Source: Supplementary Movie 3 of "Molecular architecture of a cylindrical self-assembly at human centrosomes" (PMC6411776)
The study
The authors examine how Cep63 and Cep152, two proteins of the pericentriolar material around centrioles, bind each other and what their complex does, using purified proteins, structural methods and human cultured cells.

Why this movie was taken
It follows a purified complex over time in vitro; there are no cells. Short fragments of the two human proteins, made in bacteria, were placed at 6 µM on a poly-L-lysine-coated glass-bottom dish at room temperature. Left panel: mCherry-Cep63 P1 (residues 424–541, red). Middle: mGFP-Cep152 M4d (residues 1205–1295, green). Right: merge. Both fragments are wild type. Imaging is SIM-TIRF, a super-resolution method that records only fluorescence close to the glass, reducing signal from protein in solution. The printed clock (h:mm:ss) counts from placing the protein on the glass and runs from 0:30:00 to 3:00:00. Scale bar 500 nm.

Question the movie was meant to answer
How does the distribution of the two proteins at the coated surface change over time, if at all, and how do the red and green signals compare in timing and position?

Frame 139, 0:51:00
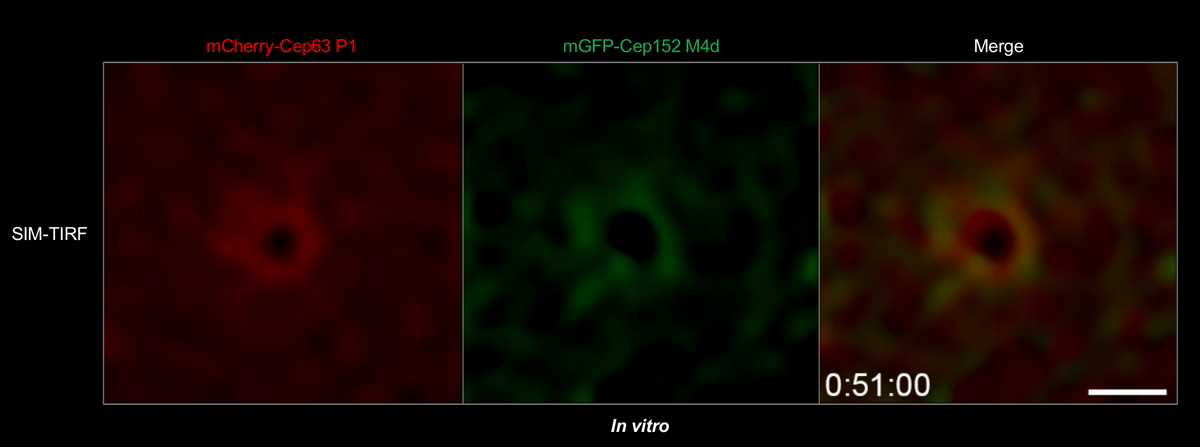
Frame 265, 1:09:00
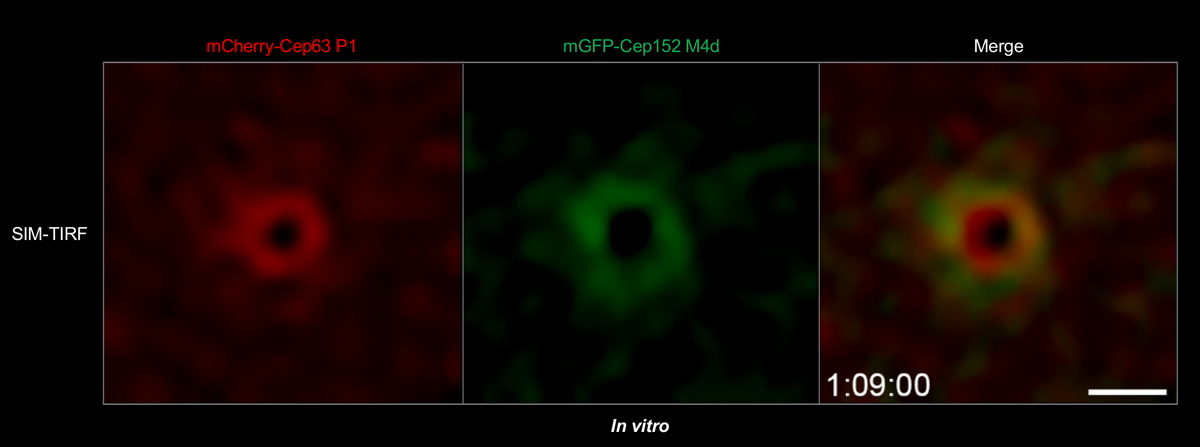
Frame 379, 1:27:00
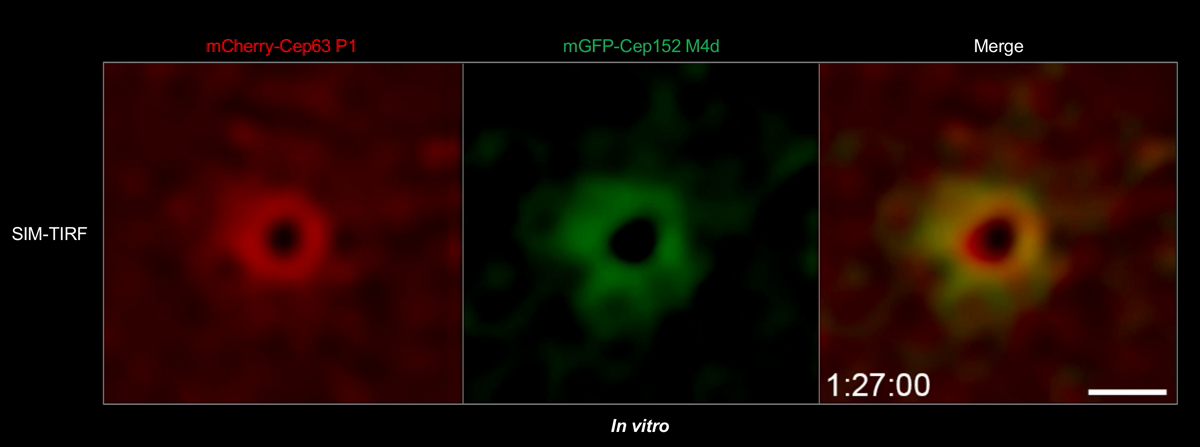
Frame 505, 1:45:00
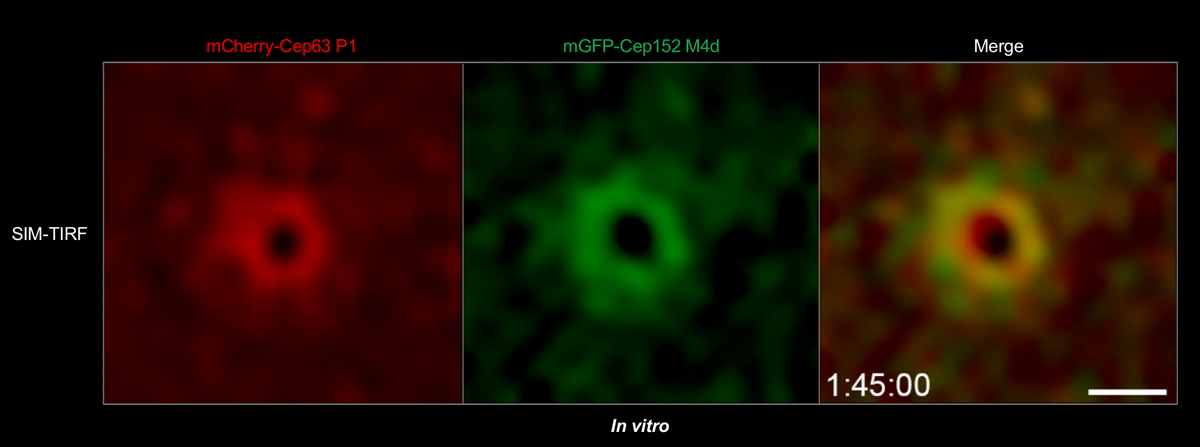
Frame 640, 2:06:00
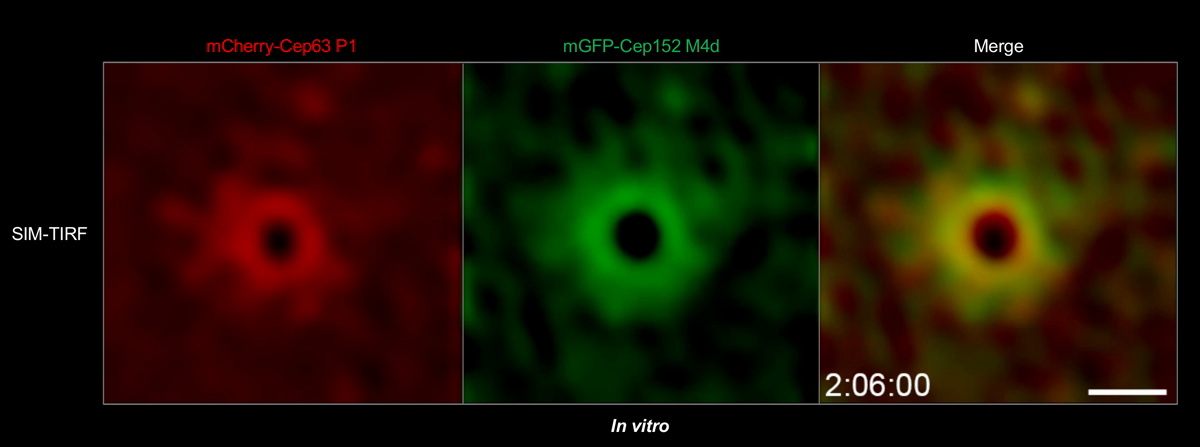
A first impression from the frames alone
Cep63 levels off early while Cep152 keeps accumulating outward. Seen: Cep63's rim is clear by 0:45–0:51 and changes little after about 1:30–1:45. Cep152 keeps brightening and broadening to nearly the end, so the merge shifts steadily toward Cep152. Inference: if both arrived only as fixed-ratio complexes, the signals should rise together. Possible causes are extra Cep152 M4d binding the outside by its own coiled-coil contacts, Cep63 leaving or exchanging, mCherry bleaching that hides new Cep63, slow mGFP maturation or a pH effect, or non-linear display scaling. A changing ratio would mean a two-stage scaffold: a paired core, then a Cep152-rich coat.

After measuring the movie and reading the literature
One ring protein plateaus while its partner spreads
In the one ring filmed, the red-tagged protein (Cep63) stops brightening after about an hour and a half while its green-tagged partner (Cep152) keeps brightening and spreading outward, but fading of the red tag could produce much of this difference and the needed controls do not exist.

First, what is missing: there is one ring in one available time-lapse, and no bleaching control, tag swap or calibrated ratio. The cause is therefore untested.

The first reader's observation holds in that ring. Above the far field, Cep63 rises quickly, is within about 10% of its ceiling by 84-90 minutes, then stays flat or falls slightly; Cep152 rises to three hours. Between 135 and 180 minutes the wall gains 31 units per hour in green and loses 11 in red. The green-to-red ratio doubles, from 0.92 to 1.87.

The outward spread is seen too. The place where Cep152 gains fastest moves from 260 to 325 to 455 nm from the centre, with ring position tracked. A fixed black level cannot do this. Cep63 makes a similar move, 214 to 325 nm, before it stops. So outward growth is shared at first; what differs is that Cep63 then stops contributing visibly.

Fading of mCherry is a strong rival. If subunits stay put, a loss of 4% per time point makes a fixed-ratio ring look almost like this. Two results go against fading as the whole story. The rate it needs rises from 2% at the wall to 5.5% outside, although uniform light should give one rate. And if subunits exchange as fast as the paper's FRAP suggests, the model fails. But FRAP used overnight rings, so exchange here is unknown. Several results also go against a ring-specific protein change: the far field turns greener as well, mature washed rings are thin and mostly yellow, and in another time-lapsed ring the two diameters nearly merge late.

Movie 2 shows a green flare at the base of both rendered cylinders. I do not use it as support: from above it is a broken concentric ring with a central spot, which looks like SIM ringing, and 0 of 2 cylinders in Movie 4 have it. The modest affinities, 60 and 117 micromolar, leave an unequal ratio chemically possible.

The paper reports Cep152 outside Cep63 and a joint rise until about 100 minutes. Its figure stops at 114 minutes and its plots show diameter only, so the later divergence is neither described nor plotted in what I viewed. The nearest later paper, PMC10336005, describes stepwise assembly without a two-colour growth curve in the passages read. Imaging rings once at three hours beside rings imaged throughout would settle fading.

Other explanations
1. True two-stage growth: paired core, then Cep152-rich outer zone (about 22%). For: the fitted red deficit grows outward, fading fails under FRAP-like exchange; modest affinities, ~60 uM assigned to Cep152-Cep152 and ~117 uM to Cep63 binding, make a fixed 2:2 ratio at 6 uM uncertain; after competition with dark complex, remnants keep more mGFP than mCherry (few remnants, background unclear). Against: a 2:2 fit at 10 uM; the overnight field of Fig. 2c and Supplementary Fig. 2m shows thin, mostly yellow rings without an evident broad green skirt, and 46% of 429 assemblies differ by less than 33 nm in diameter; in the authors' 520-nm time-lapse ring the two diameters nearly merge late. The Movie 2 green flare (103-115 px wide against 70-75 px wall) first seemed supportive, but the top view shows green fragments in a concentric outer ring plus a green central spot, typical of SIM ringing with a low green threshold; it is now neutral.
2. mGFP-Cep152 adsorbing to poly-lysine (about 15%). For: far-field green rises. Against: the gain is centred on the ring.
3. Display or black level alone (about 5%): no saturation; a compressive green display could shift some gain outward but not flatten mid-range red.
4. Slow mGFP maturation or pH (<2%): purified protein, buffered at pH 8.0 (established knowledge).
5. TIRF depth (<2%): longer wavelength normally reaches deeper, predicting the opposite (established knowledge; angles not given).

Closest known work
Nearest, opened: PMC6411776 (source): same data, Cep152-outward order and joint signal rise to ~100 min. Left as new: separate plateaus, changing ratio and outward migration of the gain, in one ring. PMC10336005 (2023, opened by passages): same complex, stepwise tetramer-octamer-hexadecamer assembly and mutant hexamers/octamers; in vitro assemblies are end-point and FITC-labelled, no two-colour growth curve in the passages read. PMC7479937 (2020 review, opened by passages): stepwise self-assembly and turnover; in cells, Cep57 and Cep63 arrive almost with Cep152, timing unsettled. PMC3728344, PMC10501443, PMC11194501, PMC13720213: not opened, openings only; cellular interdependence, nanoscale layout, Cep57 scaffolds.

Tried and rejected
Saturation, drift, repeated frames, fixed-centre blur and pure black-level clipping do not explain the divergence. 'Outward means Cep152 only' was rejected: Cep63 gain also moves out at 90-135 min. Fading with FRAP-like exchange was rejected by model; fading without exchange was not. The Movie 2 flare as independent proof was withdrawn after Fig. 2c suggested ringing; part in cylinder 2 may also be an axial colour offset. A second red spot was too weak as a bleaching control, falling rather than rising until late. The 3D movies have 4-21% saturated pixels, so no intensity ratios were taken.

